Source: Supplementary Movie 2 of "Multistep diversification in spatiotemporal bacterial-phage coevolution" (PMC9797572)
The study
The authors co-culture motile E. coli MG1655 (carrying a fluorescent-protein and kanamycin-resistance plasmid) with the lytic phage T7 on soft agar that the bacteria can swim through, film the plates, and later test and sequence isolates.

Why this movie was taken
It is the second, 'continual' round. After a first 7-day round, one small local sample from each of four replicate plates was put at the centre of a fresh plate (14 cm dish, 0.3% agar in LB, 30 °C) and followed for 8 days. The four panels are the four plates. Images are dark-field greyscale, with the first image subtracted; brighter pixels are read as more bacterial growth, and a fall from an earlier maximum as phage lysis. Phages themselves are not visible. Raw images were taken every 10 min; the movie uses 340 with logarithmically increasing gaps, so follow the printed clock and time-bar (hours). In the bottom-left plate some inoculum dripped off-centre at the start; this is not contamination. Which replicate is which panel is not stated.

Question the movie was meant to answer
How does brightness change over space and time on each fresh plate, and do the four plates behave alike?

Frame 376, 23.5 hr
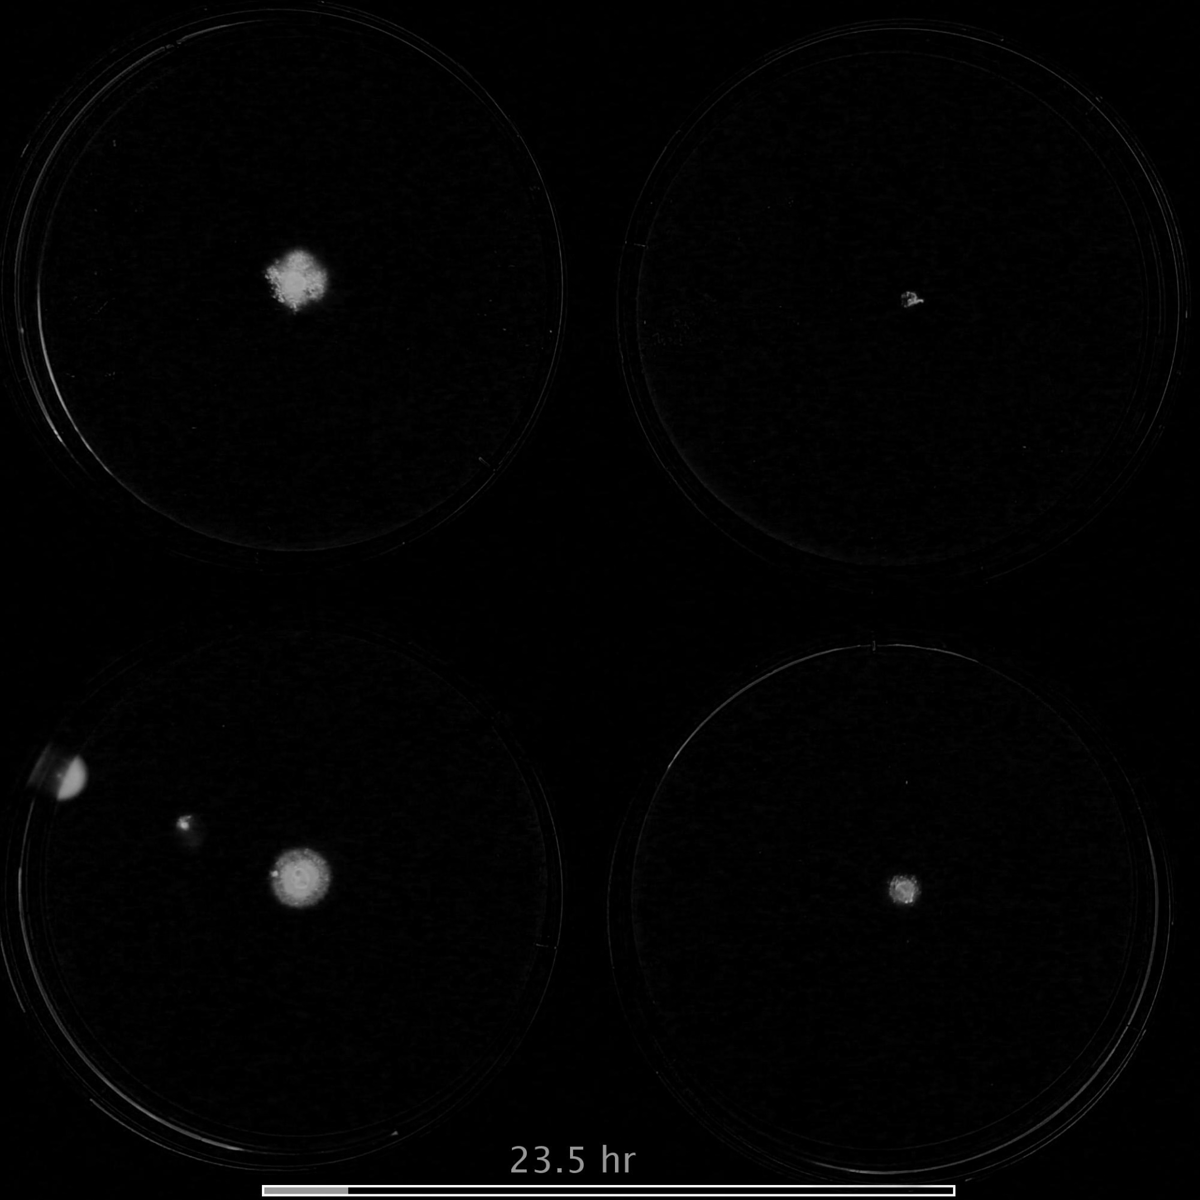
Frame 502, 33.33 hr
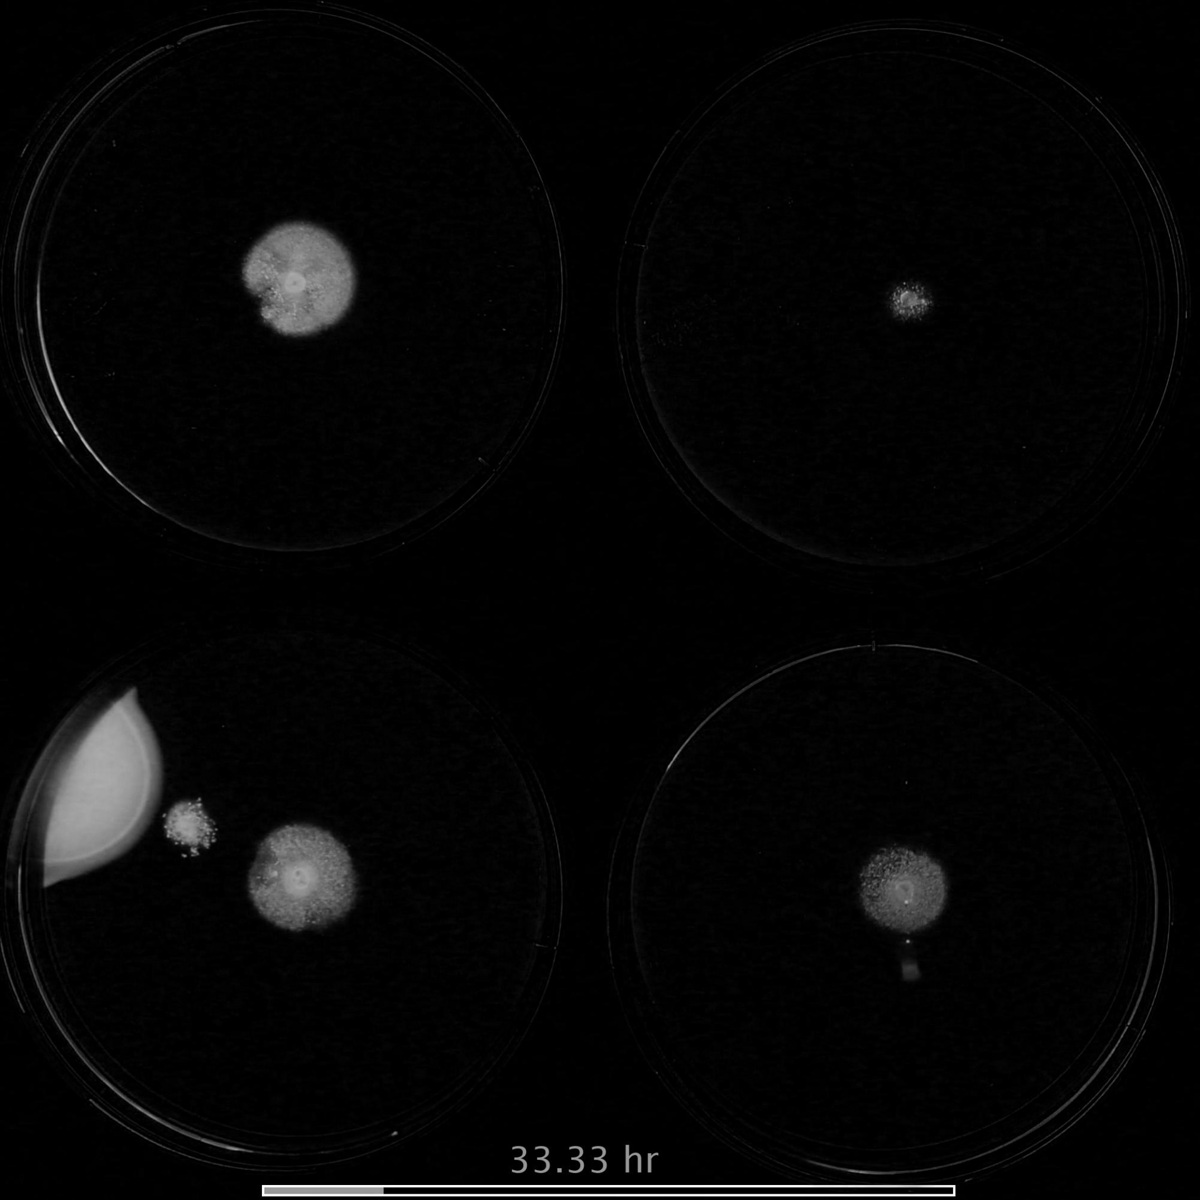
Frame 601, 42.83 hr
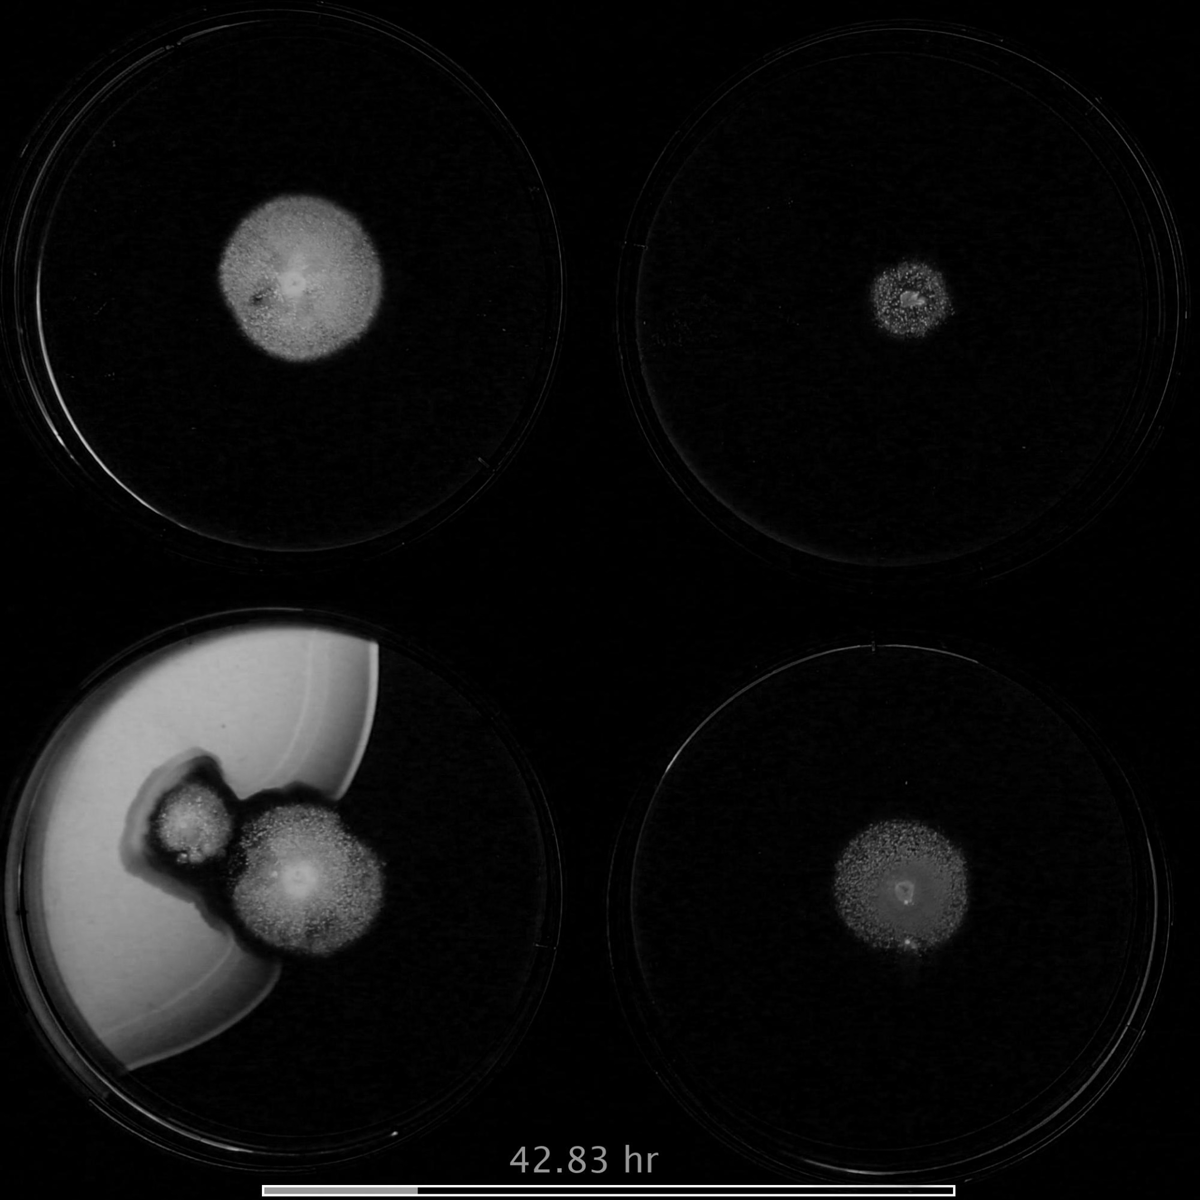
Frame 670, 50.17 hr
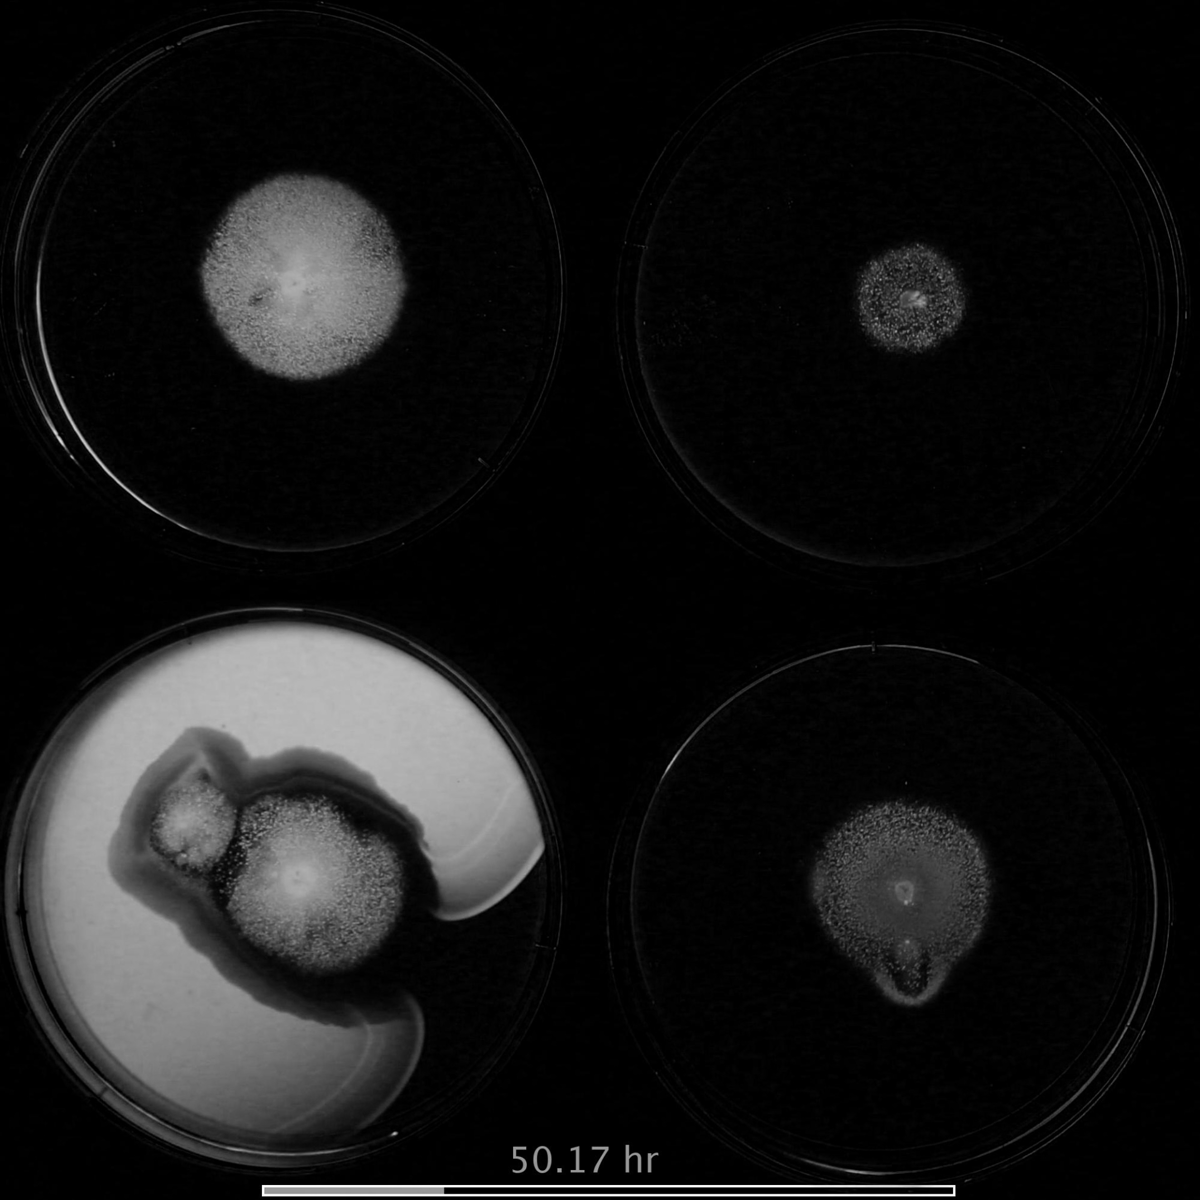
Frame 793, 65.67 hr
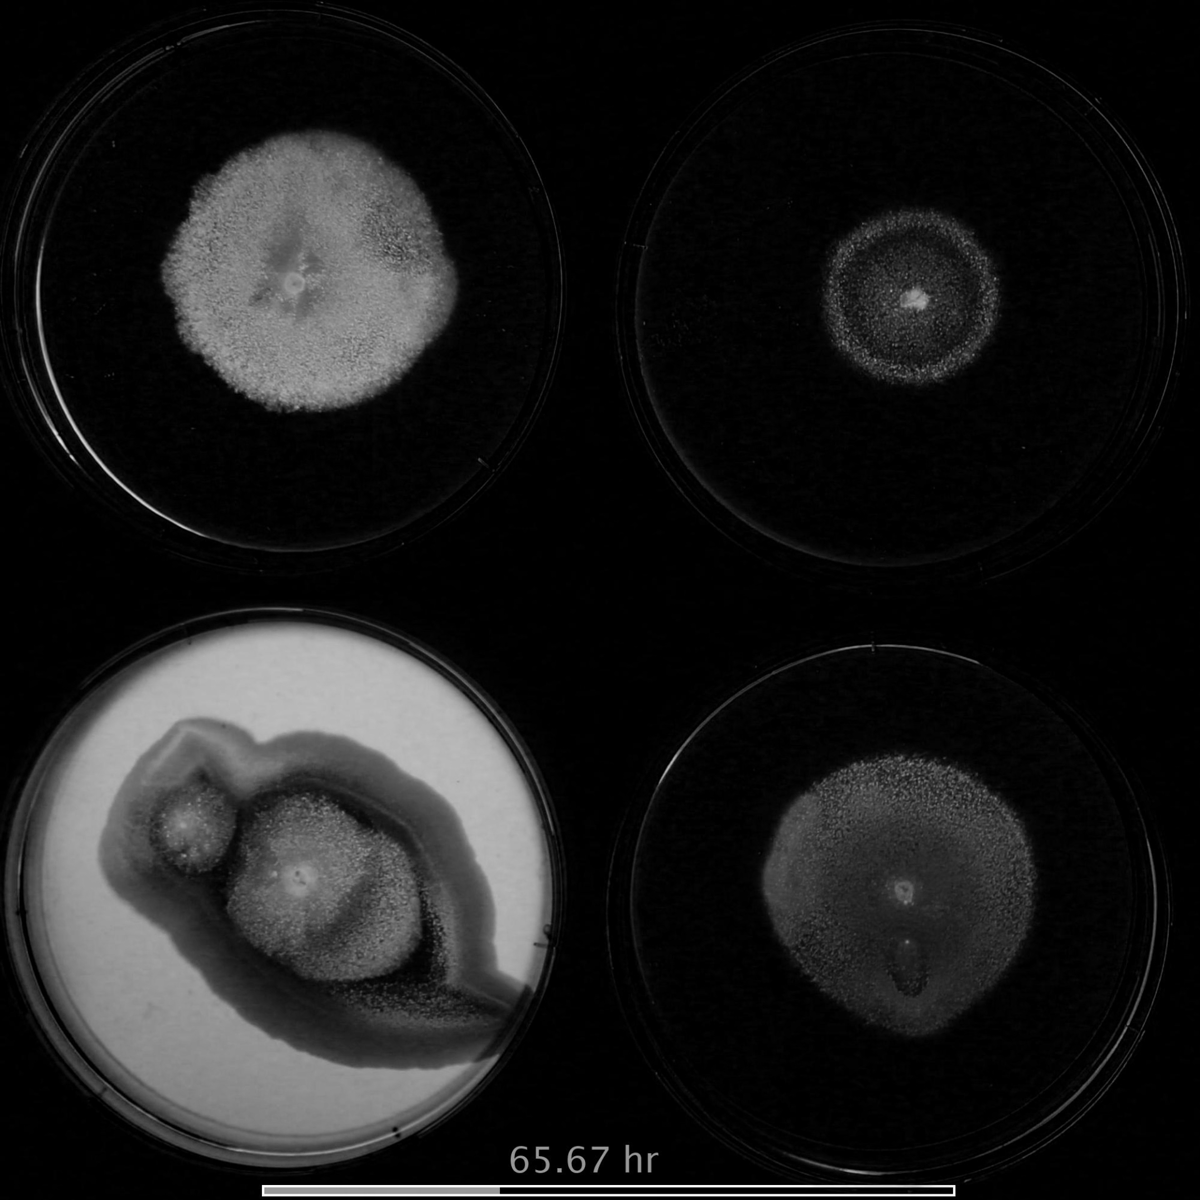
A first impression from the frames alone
Three drops from one inoculum behave in three ways, and a phage-sensitive motile lineage seems to have survived a week of co-culture. Frames: the central drop grows as a slow granular colony, the middle drip is mostly erased and regrows as puncta, and the wall drip makes a smooth fast wave that clears where it meets the other two. The background says these are the same inoculum. Inference: chance splitting gave the wall drip few or no phage, so it exposed sensitive cells that the mixture normally hides. Persistence of such cells after 7 days with a lytic phage is not obvious. They may have been in a refuge, transiently resistant, or revertants.

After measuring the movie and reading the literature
Three spilled drops, three fates; one spreads fast
On one plate, three drops of the same bacteria-and-virus sample behaved in three ways, and the fast smooth one probably began from a few bacteria without a virus able to kill them; the two bacteria later picked from its lawn resist the original T7 virus, but which virus cleared the lawn is not known.

What could not be tested comes first: phage per drop, founder sensitivity and isolate genotypes. One test went against the simple story: of eight phages isolated from the two colonies and the first-round source, none clears the two isolates from the wave's lawn; at most scattered plaques. Something lysed that lawn, and I cannot name it.

What is seen: on one plate, three drops of one sample had three fates. They became visible at 6.3 h (centre), 9.7 h (middle) and 15.3 h (wall), which suggests falling cell number. The centre made a slow granular colony. The middle seed threw a smooth ring, erased in sectors by 23.5 h, then regrew as puncta. The wall drip made a smooth wave, about 2.0-2.5 mm/h against 0.27-0.84 for the centre; near 33-36 h it threw faster arms both ways along the wall, mostly 5.8-8.6 mm/h, against about 4.9 for the ancestor. Speeds vary with tracking radius, and the acceleration's cause is open.

The clearing is best read as lysis. Lawn already bright lost 41-46% of its brightness 15-60 pixels from the colonies and 5% far away on the same plate; only 17% right at the colony edge, where colonies grow. The phage-free control was measured in one small region, to 33 h.

What 'phage-sensitive' means: the paper's map places Bac31 and Bac32 in the lawn. Both (2 of 2) resist the phage block containing ancestral T7, yet are lysed by about 15-17 other phages, including two of three from their own site. Six isolates from the colonies and source differ, three checked in raw spots and three by matrix column. So T7-sensitive endpoint cells are not supported, and a T7-resistant lineage open to some coevolved phages fits better. But these are 192 h isolates from ground crossed by the faster arm. Further, four first-round isolates of this replicate, Bac78-81, appear partly infected by wild-type T7, so partly sensitive bacteria can last a week here. A more sensitive founder, with resistance gained later, stays possible (about 0.2).

The paper notes the drip, excludes contamination and plots the plate, but in the passages read does not compare the drops. Nearest opened work shows bacterial fronts outrunning or carrying phage without coevolution. What is left as new is the three-drop comparison and its link to the mapped isolates: a neat case of known processes. Genotyping Bac31/32 against Bac42/54/62/65 and spotting dilutions of the source sample would settle it.

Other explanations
1. T7-sensitive or more sensitive founders (survivors or revertants), with Bac31/32 gaining resistance during the round: about 0.2. For: 0 of 8 colony and source phages clears Bac31/32, yet the lawn lysed; and four evolved isolates (columns 78-81, replicate 3, first round; Bac78-81 on the same-position plate) appear partly infected in rows that include wild-type T7, so partly T7-sensitive bacteria did survive a week on this replicate, though not picked at the source site. Against: 2 of 2 lawn isolates resist wild-type T7; 0 of 94 evolved isolates join the fully sensitive wild-type block; the sampling site drifted from 133 to 115 grey without sharp lysis.
2. One genotype, form set by phage load: about 0.15. For: the middle drip goes from smooth to granular. Against: 2 lawn and 6 colony or source isolates differ in profile.
3. Contamination: about 0.03. Authors exclude it by sampling and sequencing.
4. Clearing by inhibition or nutrient loss: about 0.03. Against: bright lawn goes dark near colonies, 0.05 far away. The weak fall at 0-15 px is probably colony growth filling in (inference).
5. Other: about 0.04.
The acceleration at 33-36 h is separate and unresolved: faster mutant, or wall, film or chemotactic-band effect. Both arms start nearly together, which disfavours two independent mutations.

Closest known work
Nearest: PMC9797572 (source, opened): same plate, isolates and profiles; coexisting classes reported; drops not compared.
PMC12873837 (opened, passages): motile E. coli fronts outrun T4 while most front cells stay susceptible. Same: susceptible migrating fronts near phage. Differs: hours, ancestral cells, no split drops.
PMC13685945 (opened, passages): T7 drop beside sensitive E. coli on swim plates; phage copropagation, escape or extinction; front speeds 3.5-8.5 mm/h across agar concentrations. Differs: coevolution excluded.
Search openings only: PMC8509860 (phenotypic resistance in structured habitats), PMC6112682 (leaky resistance), PMC4482675 (E. coli-T3 arms race in chemostats).
Left as new: the within-plate comparison of three drops from one coevolved sample, and its link to the mapped isolates.

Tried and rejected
Frame repeats and saturation do not explain the pattern; drift was checked only before the wave filled the reference area. Inhibition in place of lysis: disfavoured by loss of existing brightness. Whole erasure of the middle drip: rejected, since the seed only dims from 137 to 99 grey and recovers. Inner-ray wave speeds after 35 h, and centre-colony rays once the wave merged with them, were dropped and rim tracking used. Founder number not estimated: no growth rate was measured. My first version said the novel lineage was absent from four picks and cited a four-plate control measurement; the counts are six picks, and one small control region.

